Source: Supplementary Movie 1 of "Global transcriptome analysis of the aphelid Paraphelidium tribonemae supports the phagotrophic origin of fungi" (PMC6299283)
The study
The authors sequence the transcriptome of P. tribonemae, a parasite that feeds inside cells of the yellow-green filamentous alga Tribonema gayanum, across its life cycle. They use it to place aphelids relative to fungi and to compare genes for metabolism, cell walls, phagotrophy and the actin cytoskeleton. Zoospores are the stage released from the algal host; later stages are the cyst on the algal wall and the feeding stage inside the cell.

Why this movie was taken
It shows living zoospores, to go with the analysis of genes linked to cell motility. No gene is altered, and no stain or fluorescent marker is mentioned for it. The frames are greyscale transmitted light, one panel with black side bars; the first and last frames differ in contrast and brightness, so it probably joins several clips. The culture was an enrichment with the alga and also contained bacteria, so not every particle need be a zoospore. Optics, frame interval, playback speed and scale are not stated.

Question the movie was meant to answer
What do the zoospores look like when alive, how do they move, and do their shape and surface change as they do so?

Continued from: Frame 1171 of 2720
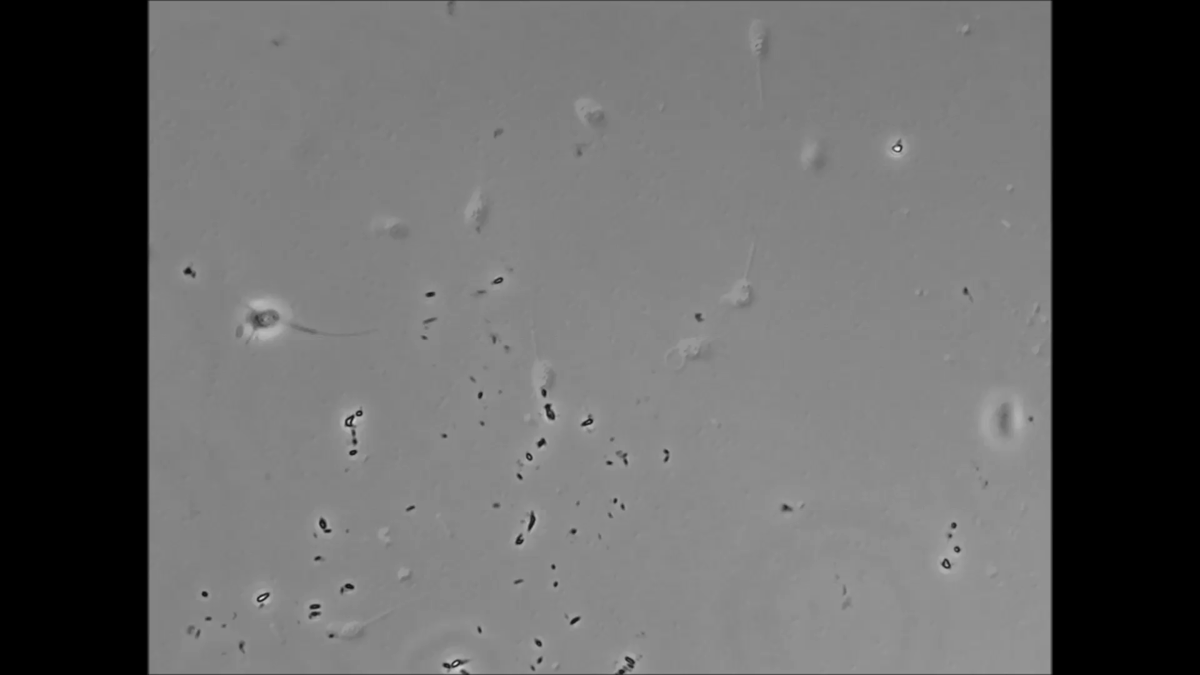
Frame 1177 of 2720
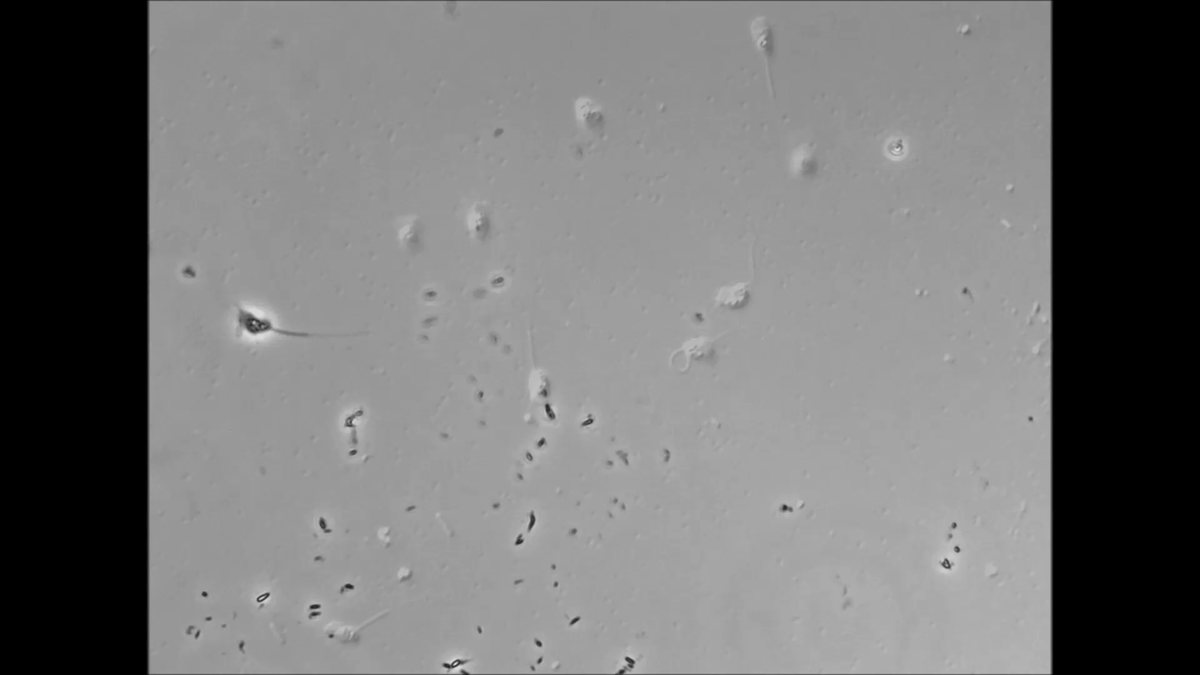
Zoospores in both overlapping clips keep reshaping their surfaces with little travel. The outgoing crawler advances less than half a body length, flagellum still trailing, while its fan of filopodia gives way to a pointed, angular front. Actin protrusion has probably been gathered into fewer sites, though focus shifts and fading could hide fine projections. The bacterium ahead of it is no longer distinct; contact or overlap is likely, but nothing shows engulfment.

The defocused body near the edge vanishes abruptly while neighbouring bacteria hold their places, so it was probably a zoospore swimming above the surface, unless a recording gap intervened.

Among the incoming zoospores, one replaces a one-sided extension with a broader, ragged margin while its flagellum stays nearly straight. Its neighbour's loop is now clearer: an even, closed ring that may be a curled flagellum or a curled pseudopod. A thin, straight process stands on the opposite side of that cell, as slender as the filopodia around it and so probably one of them. The dissolve is strengthening this clip, so both are coming into view rather than growing.

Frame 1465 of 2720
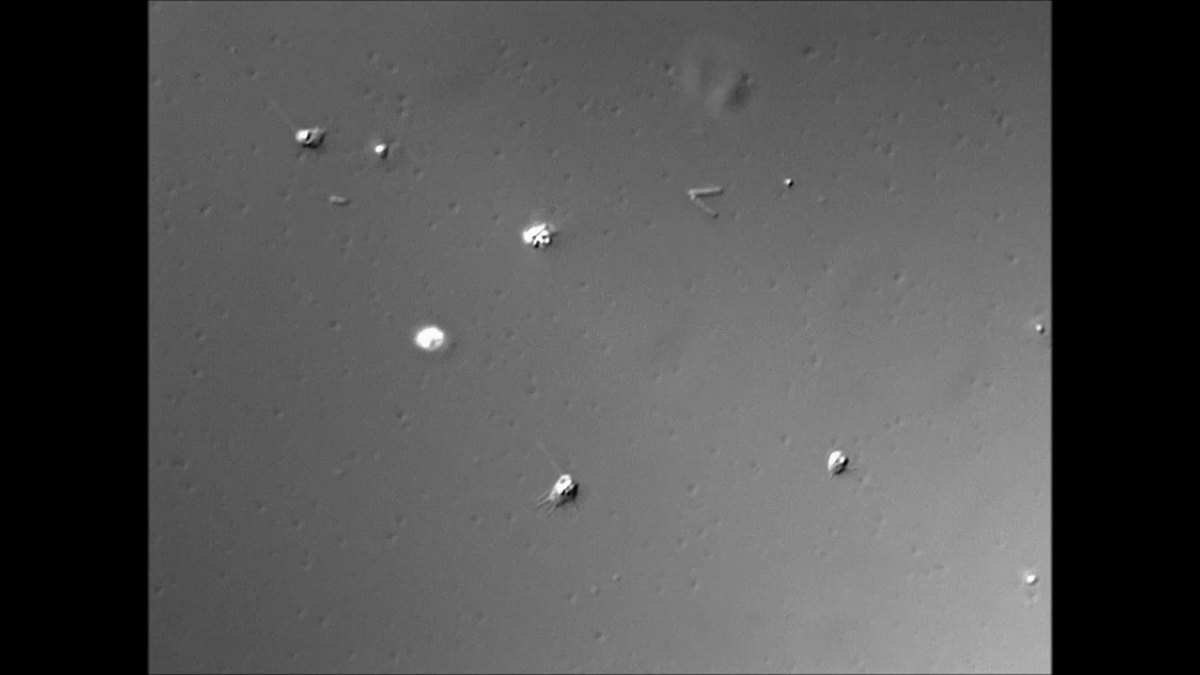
Most zoospores here crawl steadily with the flagellum trailing, while a few move fast. Before the cut, three advance in small, consistent steps. The looped cell instead turns and shifts slightly, keeping its loop throughout, though the ring opens into a hook; the thin straight process on its other side swings, shortens and is gone as a lobe pushes out there. The lasting loop is therefore probably the curled flagellum, and the transient process a filopodium. Other cells vanish or appear several body lengths away, probably by swimming.

In the next preparation, also in relief contrast, the right-hand cell first has a forked front, advances about a body length, then slows as it becomes a compact oval. Actin protrusions were probably withdrawn, though refocusing could hide fine ones. The lower central cell does the reverse: it speeds up and now bears several long, roughly parallel filopodia on one flank, not directly opposite the flagellum. The upper-left cell's flagellum swings through roughly a right angle as its body moves away, consistent with dragging.

A spiky cell stays in place with short projections around it and no clear flagellum, so protrusion alone does not produce travel; adhesion and polarity probably matter. The bright, smooth oval also stays put; whether it is a cyst is unknown.

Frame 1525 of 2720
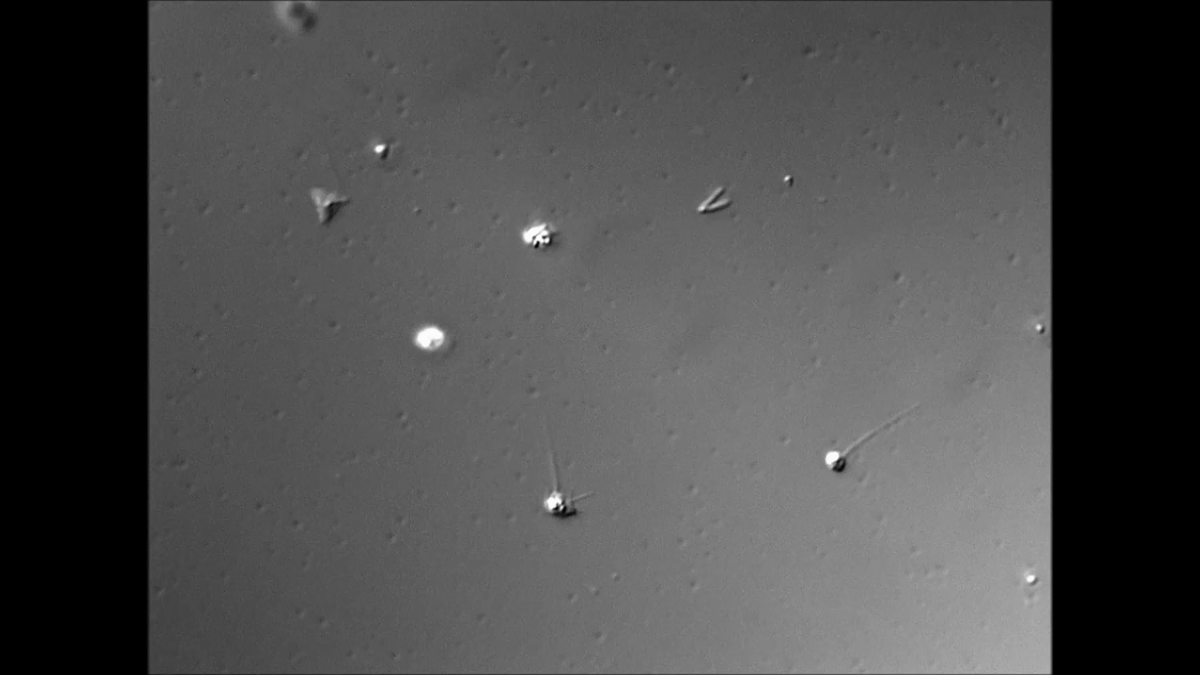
The zoospores switch between probing in place and what is probably a departure from the glass. The upper-left cell first reworks its lobed front almost without moving, then lies about two body lengths away in the next picture, far beyond its earlier steps, as a paler, three-pointed body with only a faint, curved flagellum. The sudden leap and soft contrast suggest that it has let go and is lifting off with protrusions still extended; a rapid spread into several thin lamellipodia would look similar. The cell now covers the spot where a rod, probably a bacterium, lay. Overlap is the safest reading, since nothing shows engulfment.

The lower central cell loses its parallel filopodia, then extends a lobe and a slender straight projection on the opposite flank, shifting less than a body length. The right-hand cell rounds up and stays put while its straight flagellum swings through about 60 degrees over several pictures. Crawling cannot have dragged it there, so the body pivoted or the flagellum moved actively; its greater visible length is probably focus.

Defocused cells and one with a curved flagellum appear and vanish, probably swimming past. The spiky cell and bright oval remain unchanged.

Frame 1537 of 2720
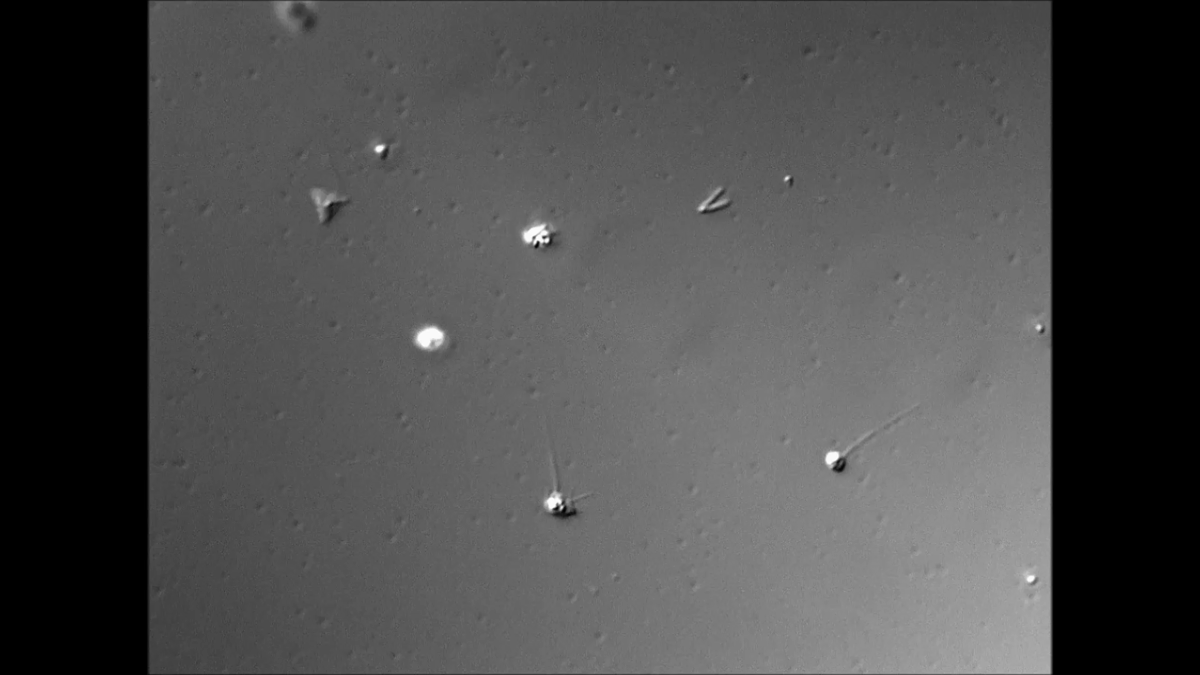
No new moment of the zoospores' behaviour is recorded here: one picture is held, down to its fine grain, so their stillness is not a biological pause. The upper-left cell's three-pointed outline and the lower central cell's lobe and slender projection cannot be said to persist, and the unchanged line of the right-hand flagellum says nothing about whether dynein was driving it.

What the picture does show is two contrasting states side by side. The lower central cell is polarised, with its protrusions clustered on one flank. The right-hand cell is compact and round with no visible protrusion, its flagellum fully extended as a thicker shaft and a thinner tip. Swimming zoospores of the related *P. letcheri* are described as spherical (PMC7325670), so this cell may have withdrawn its protrusions before leaving the surface, but rest between bouts of crawling would look the same.

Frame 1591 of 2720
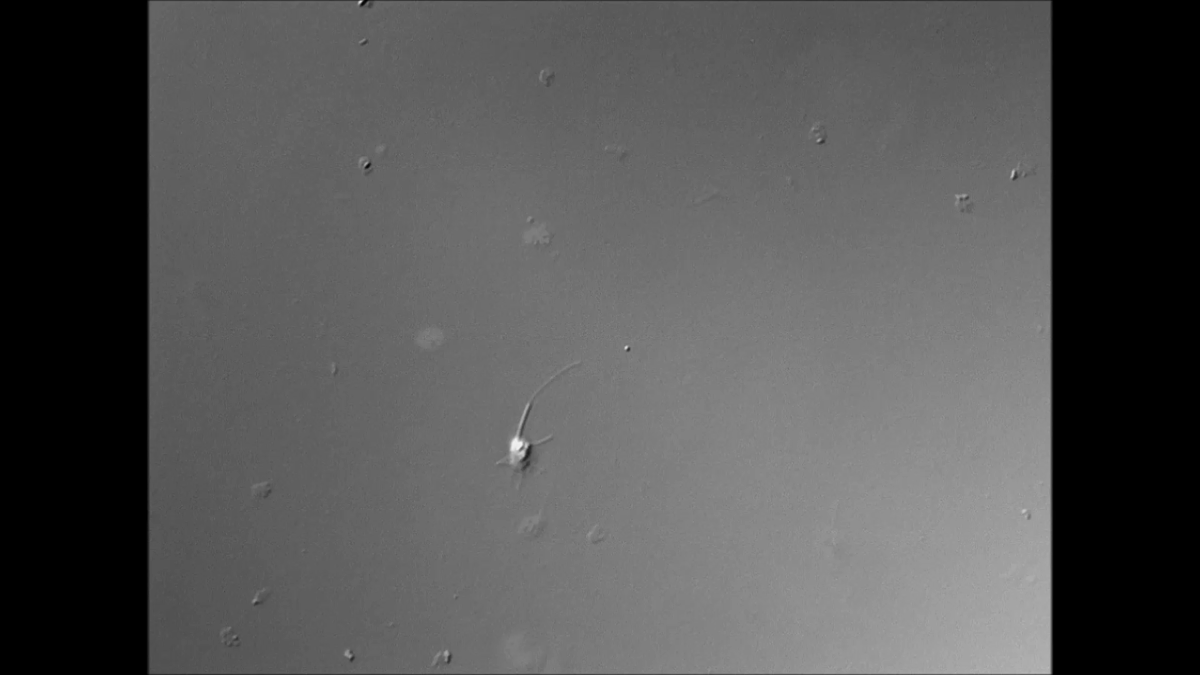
The zoospores move on, two of them abruptly. The upper-left cell is already gone in the next picture, and a rod, probably the bacterium it covered, is visible there again; this supports departure by swimming and overlap rather than engulfment. The lower central cell loses its sideways projection and elongates opposite its flagellum, with a fan of filopodia, yet moves less than a body length. The right-hand cell first sits still while its flagellum looks short and hooked in one picture and long and straight in the next, probably bending out of the focal plane, which suggests some active movement. It then spreads a pale margin, takes a short step flagellum-last, and in the next picture lies several of its own widths farther on, still flagellum-last. That leap is too long for its earlier crawling, so it has probably released the glass, unless a recording gap intervened.

A new preparation is dissolving in. Its zoospore shows a thick flagellar shaft narrowing abruptly to a thin, gently curved tip, strengthening that taper as real structure. Filopodia radiate from its front and flanks, and one slender projection tilts toward the flagellum while the body barely shifts, probably probing. Its growing clarity partly reflects the dissolve, so new outgrowth cannot be assumed.

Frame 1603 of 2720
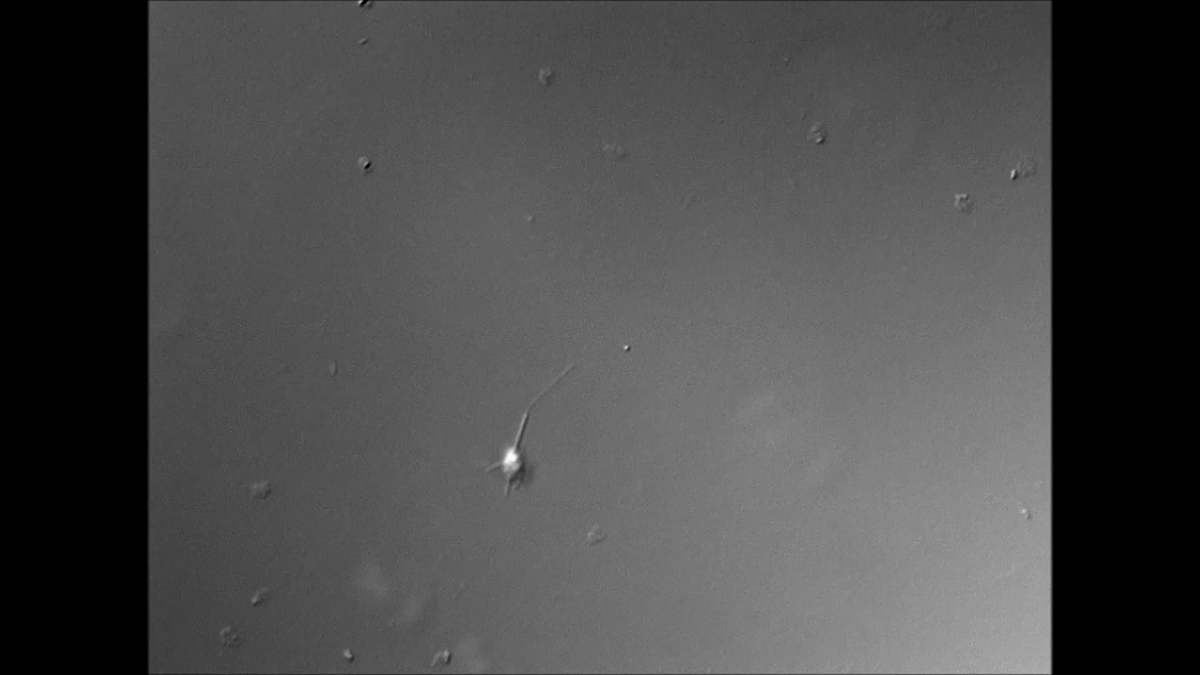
The zoospore takes a short step forward and drops one of its side protrusions. Its granular body moves about half a body length, roughly opposite the flagellum, while nearby bacteria hold still. The slender projection that tilted toward the flagellum is gone, while the short one already on the opposite flank remains and those at the front are still out. Actin was probably disassembled at the side facing the flagellum and kept where the cell is heading, although rotation of the body or the slight loss of focus could hide a projection.

The flagellum shifts with the body, and its curved thin tip straightens, leaving a slight bend where the thick shaft ends. This fits passive drag on a flexible tip. In many eukaryotic flagella such a thin tip lacks the outer doublet microtubules, but this movie cannot show that here.

Cell and defocused bodies change together, with stillness before and after, so this is probably sparse sampling rather than a sudden lunge. The defocused bodies that appear are probably zoospores swimming above the surface, but no flagella are resolved.

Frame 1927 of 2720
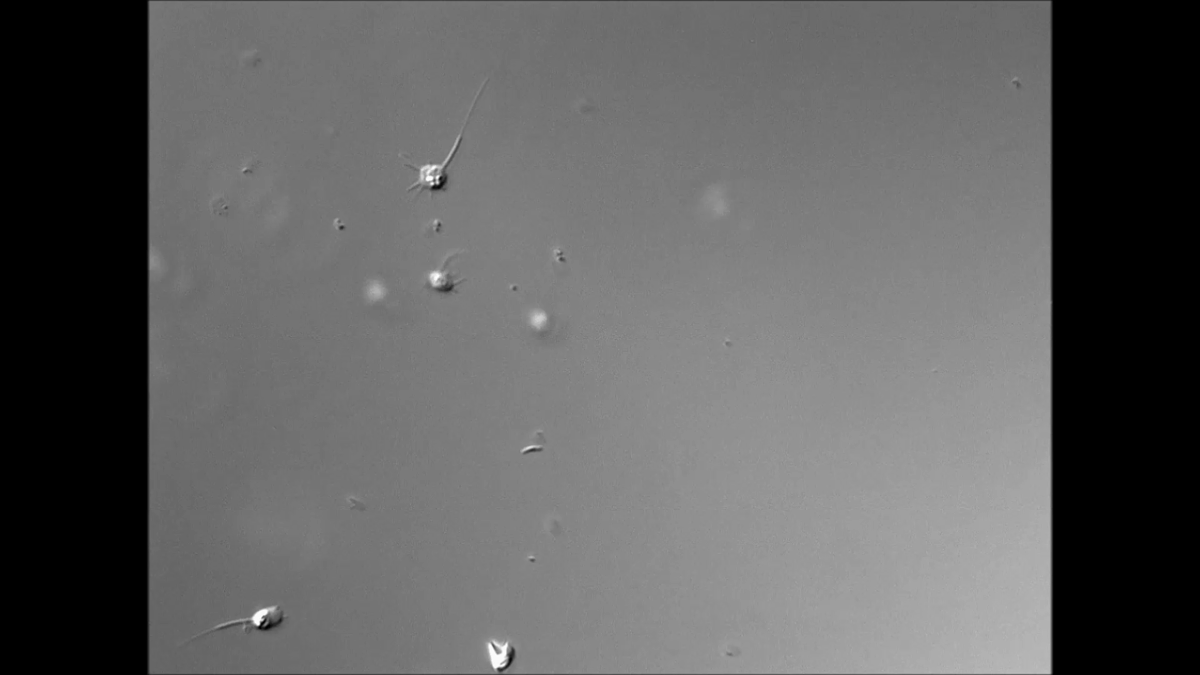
The zoospore keeps crawling, flagellum last, behind a renewed fan of protrusions. The scale bar that now appears makes its body about 2.5 µm wide and its flagellum about 10 µm long, roughly 4 µm of thick shaft and 6 µm of thin tip. It advances roughly 8 µm past stationary bacteria while several filopodia, some longer than the body is wide, spread from its front and one flank and later shorten to a few at the front. Actin-supported filopodia are probably sampling or gripping the glass. The complete standstill while the scale bar shows is a held frame, not rest.

In a new preparation, the upper zoospore sprouts filopodia on the flank toward which it shifts about half a body length, again linking protrusion with direction. The lower-left cell creeps similarly, flagellum trailing. The middle cell shifts about as little; its flagellum is hooked, with the thin tip reaching the same small particle picture after picture. The tip may be stuck there, so small body movements could change the hook's curvature as well as active bending could. Rounded cells without visible protrusions cross the field in long steps, and one trails a long, wavy flagellum behind its direction of travel, which strengthens the swimming reading although no beat is followed.

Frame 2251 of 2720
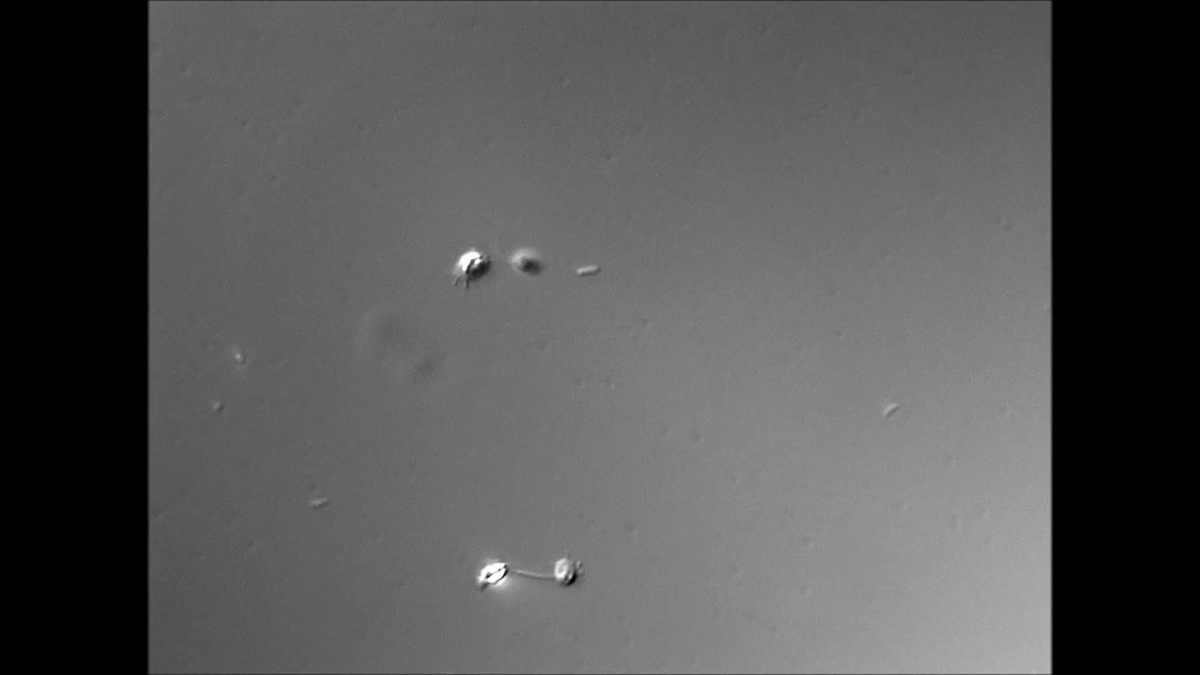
The zoospores keep crawling steadily, flagellum last. Before the cut, the upper and lower-left cells cover about 6 and 7 µm, two or more body lengths, in steps of less than 1 µm; the upper one advances toward the side where it fans out filopodia, again linking actin-supported protrusion to direction. The middle cell is instead tethered: its body swings nearly 3 µm away in one step, pulling its hooked flagellum almost straight, then swings back and later lifts out of focus, while the thin tip keeps to the same small particle. The tip is probably stuck there, so body movement can account for much of the flagellum's changing curve, though active bending may drive the swing.

In the next preparation, the lower right-hand zoospore moves about a body length from a bright, stationary body while its flagellum swings roughly 65 degrees. The strand now lying between them is therefore its flagellum, not evidence of a cytoplasmic bridge; contact is unproven. Short filopodia stand mainly on its far side. The upper cell replaces a lobe at one end with filopodia on one flank and creeps that way. A thin, straight process on its other side shortens and vanishes; it is as slender as the filopodia, so it need not be the flagellum, which is not clearly seen. The defocused body beside it is probably a swimmer that arrived recently.

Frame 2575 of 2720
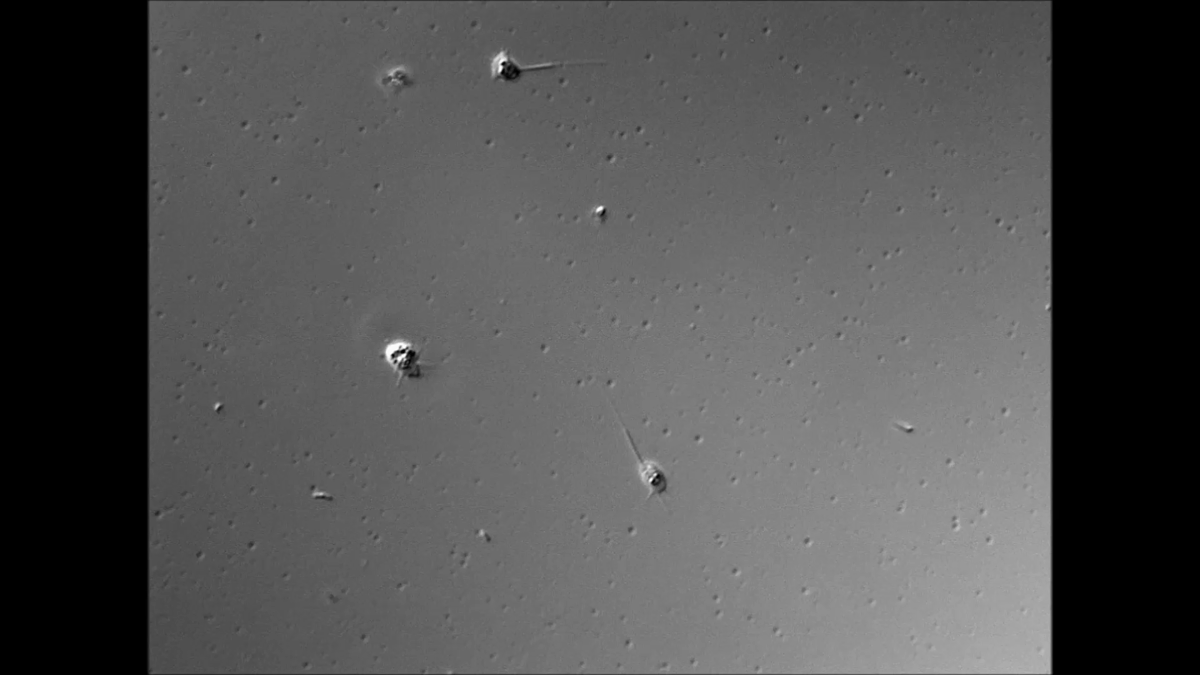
The zoospores crawl where their filopodia point and steer by moving that front. The upper cell of the trio covers about 11 µm, some four body lengths, in steps mostly below 1 µm, always with filopodia on its leading side even when a few stand elsewhere. Its one larger jump is shared by the right-hand cell, so it is probably a recording gap. The filopodia shift from its left flank to its underside as its path bends downward, suggesting that actin assembly is relocated gradually rather than the cell stopping to repolarise. Its flagellum is never clearly visible, so its contribution cannot be judged.

The right-hand cell draws away from the bright body, taking the strand with it, which confirms that strand as its flagellum. It extends projections, becomes a compact oval, then turns; its flagellum swings behind it, and filopodia finally stand at the opposite pole. The bright body stays put until late, then vanishes abruptly, making a departing cell likelier than a firmly attached cyst.

Others appear or vanish between views, probably swimming. One, near the top, slows to a crawl with its flagellum trailing. The rods turn and drift, so the fixed marks on the glass are the safer reference.

